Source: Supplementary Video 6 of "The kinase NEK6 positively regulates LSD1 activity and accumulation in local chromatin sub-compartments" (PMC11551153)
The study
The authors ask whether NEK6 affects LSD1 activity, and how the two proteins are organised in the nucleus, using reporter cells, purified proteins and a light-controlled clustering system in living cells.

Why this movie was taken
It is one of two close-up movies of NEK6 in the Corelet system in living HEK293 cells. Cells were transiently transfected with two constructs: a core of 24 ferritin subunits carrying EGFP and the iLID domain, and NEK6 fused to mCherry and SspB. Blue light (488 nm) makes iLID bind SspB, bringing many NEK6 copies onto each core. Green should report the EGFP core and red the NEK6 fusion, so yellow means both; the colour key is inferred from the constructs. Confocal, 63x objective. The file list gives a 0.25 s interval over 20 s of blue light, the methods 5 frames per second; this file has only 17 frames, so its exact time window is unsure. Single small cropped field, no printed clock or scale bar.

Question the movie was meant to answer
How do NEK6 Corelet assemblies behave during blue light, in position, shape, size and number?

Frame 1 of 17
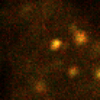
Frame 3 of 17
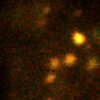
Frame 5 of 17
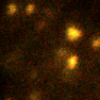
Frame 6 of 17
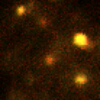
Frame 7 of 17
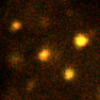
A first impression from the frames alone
Unrelated assemblies tend to stretch along the same oblique axis. The notes treat each elongation separately, as relaxation, tumbling or scan skew. In the whole sequence most clearly elongated assemblies tilt the same way (lower-left to upper-right), although they differ in size, place and frame. Exceptions are the frame 10 body, which stretches roughly the other way, the upright right-hand body in frame 13 and the broad central body in frame 14. Freely tumbling clusters or independently relaxing droplets should have no shared axis. An asymmetric or astigmatic point-spread function could give one and could turn it with depth. A real cause would be shear or a confining channel in the cell that aligns or stretches the assemblies. An optical cause would remove much of the apparent re-stretching that kept liquidity undecided; a cellular cause would be new. The tilt is judged by eye on few pixels.

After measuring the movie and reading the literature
Shared tilt of NEK6 spots is probably instrumental
In this movie 44 of 48 elongated NEK6 spots lean the same way, and a similar lean shows in both other NEK6 movies measured, so the microscope is more likely than the cell to cause it, although no calibration image exists to prove that.

NEK6 clusters formed by blue light look like mobile droplets that merge, and their roundness is part of the case that they are liquid. The first reader noticed that unrelated clusters lean alike. In this movie that is correct: 44 of 48 elongated foci in green lean lower-left to upper-right, averaging 48 degrees, and red agrees within a median 7 degrees. By track, 24 of 27 fragments lean that way and none carries the result. Round spots injected into the background do not, and mirrored frames mirror the answer. Exceptions are real: frames 10, 13 and 14 as named, and the bright upper body in frames 3, 5 and 6.

The cause is not tested. Beads, a rotated scan or a z-stack would decide, and none exists. What can be compared is whether the axis follows the cell or the image. In green it is similar in 3 of 3 NEK6 movies, at 48, 46 and 49 degrees, and in 4 of 4 quadrants of the one whole nucleus. Steps in Video 6 have no shared direction. A direction fixed to the instrument is therefore the best reading, at about 80%; a cellular cause keeps about 10%.

Within the instrument, diagonal optical blur is likeliest, but the evidence is divided. In Video 6 the extra diagonal width does not grow with spot size, as added blur predicts. In Video 5 it does grow, roughly in proportion over the first three size bins, which fits a stretched image better. Steps in Video 5 are isotropic (n=2,359, aspect 1.02), against stretching, but the linking method favours isotropy. By the figure scale bars the blur would also differ three- to four-fold between the two movies. Further results against a simple account: red foci in Video 7 have no significant axis (23 of 41), the LSD1 movie shows only a weak one (70 of 115 in green), and large or dim foci in Video 5 tilt less. Background texture leans slightly the same way at 2-3 pixels.

The consequence is modest. A constant correction takes strongly elongated foci from 21 to 11 of 68, so mild diagonal stretching in these movies should not be read as droplet physics. The frame 10 body, lying across that diagonal after the frame 9 pair shown fusing in Fig. 5d, may be a true merging shape. Nothing I read in the paper reports the axis; Supplementary Fig. 5 was read by legend only. The nearest opened paper, 3D-Speckler, describes the missing bead calibration. I score this as a probable ordinary imaging artefact.

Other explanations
1. Cellular shear, channel or aligned chromatin, about 10%. Against: similar green axis in 3 of 3 NEK6 movies; 4 of 4 quadrants; steps show no shared axis in Video 6 (n=41, R=0.10, p=0.65). For: LSD1 Video 4 hardly shows it, but its structures are broad and irregular. Independence of cells is not stated: Videos 6 and 7 could come from one cell.
2. Geometric stretch of the image, about 12% (counted within the instrumental 80%). For: the size trend in Video 5. Against: it should stretch Video 5 steps by about 1.4, and they show 1.02 (n=2359), but those were mutual-nearest-neighbour links inside a circular 6 px gate with localisation noise, which pulls the result towards isotropy; the nucleolus-like hole reads 1.09-1.22 at 133-135 deg in later frames and 1.47 at 154 in early ones (threshold dependent), not 47.
3. Motion during the scan, about 3%: axis unrelated to step direction (n=30, R=0.23, p=0.22). Sub-frame vibration is not excluded.
4. Codec, resampling or noise, about 4%: Video 6 background correlation is equal on both diagonals at 1 px (0.371 vs 0.362) but slightly favours this diagonal at 2-3 px (0.178 vs 0.140, 0.132 vs 0.091), possibly residual faint foci; Video 5 frame 1, before clustering, shows a smaller excess at 2 px (0.128 vs 0.090). Injected spots show no bias.
5. Merging pairs as common cause, about 1%: isolated foci tilt too. Mergers may explain exceptions such as frame 10.
6. Chance or one track: rejected for Video 6.
Remainder: unidentified.

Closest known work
Nearest opened: PMC11349494 (3D-Speckler, passages): fits Gaussians to beads to calibrate point-spread function, size accuracy and chromatic aberration. Same measurement in kind; the bead calibration is what is missing here; not about condensates.
PMC11574006 (passages opened): nuclear bodies elongate in nuclei squeezed through constrictions, with Corelets as probes: nearest case of the cellular rival; an imposed constriction gives the geometry there, and the passages returned describe no shared image axis.
PMC3818239 (ConfocalCheck; word search only, no match): confocal performance checks.
Abstracts only: PMC4975716 (ellipticity and astigmatism of a scanning focus); PMC5691043 (confocal aberration sensing); PMC8514506 (condensate fusion and shear relaxation); PMC11368818 (optical artefacts in size and shape).
Left as new: only that these particular published movies carry a shared diagonal tilt, a caution for reading their droplet shapes.

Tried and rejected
Checks returned nothing and were rerun smaller. The Video 5 mean-focus fit was unstable (green bootstrap ratio 1.26-13.7; red fit 79 deg, ratio 2.63) and is not used. Red and green axes in Video 7 differ by a median 60 deg (n=10). Subtracting the median quadrupole lowers the Video 6 median ratio from 1.23 to 1.15 and ratios >1.3 from 21 to 11 of 68; the loss of a common residual axis (R=0.05) is largely built into the subtraction. The falling share of extra variance with size in Video 6 (rho=-0.39, p=0.001) shares measurement error with size, so I do not use it as proof of blur. The first version of this report left out the Video 5 size trend, which goes against a constant blur; it is now included and probabilities are lowered.

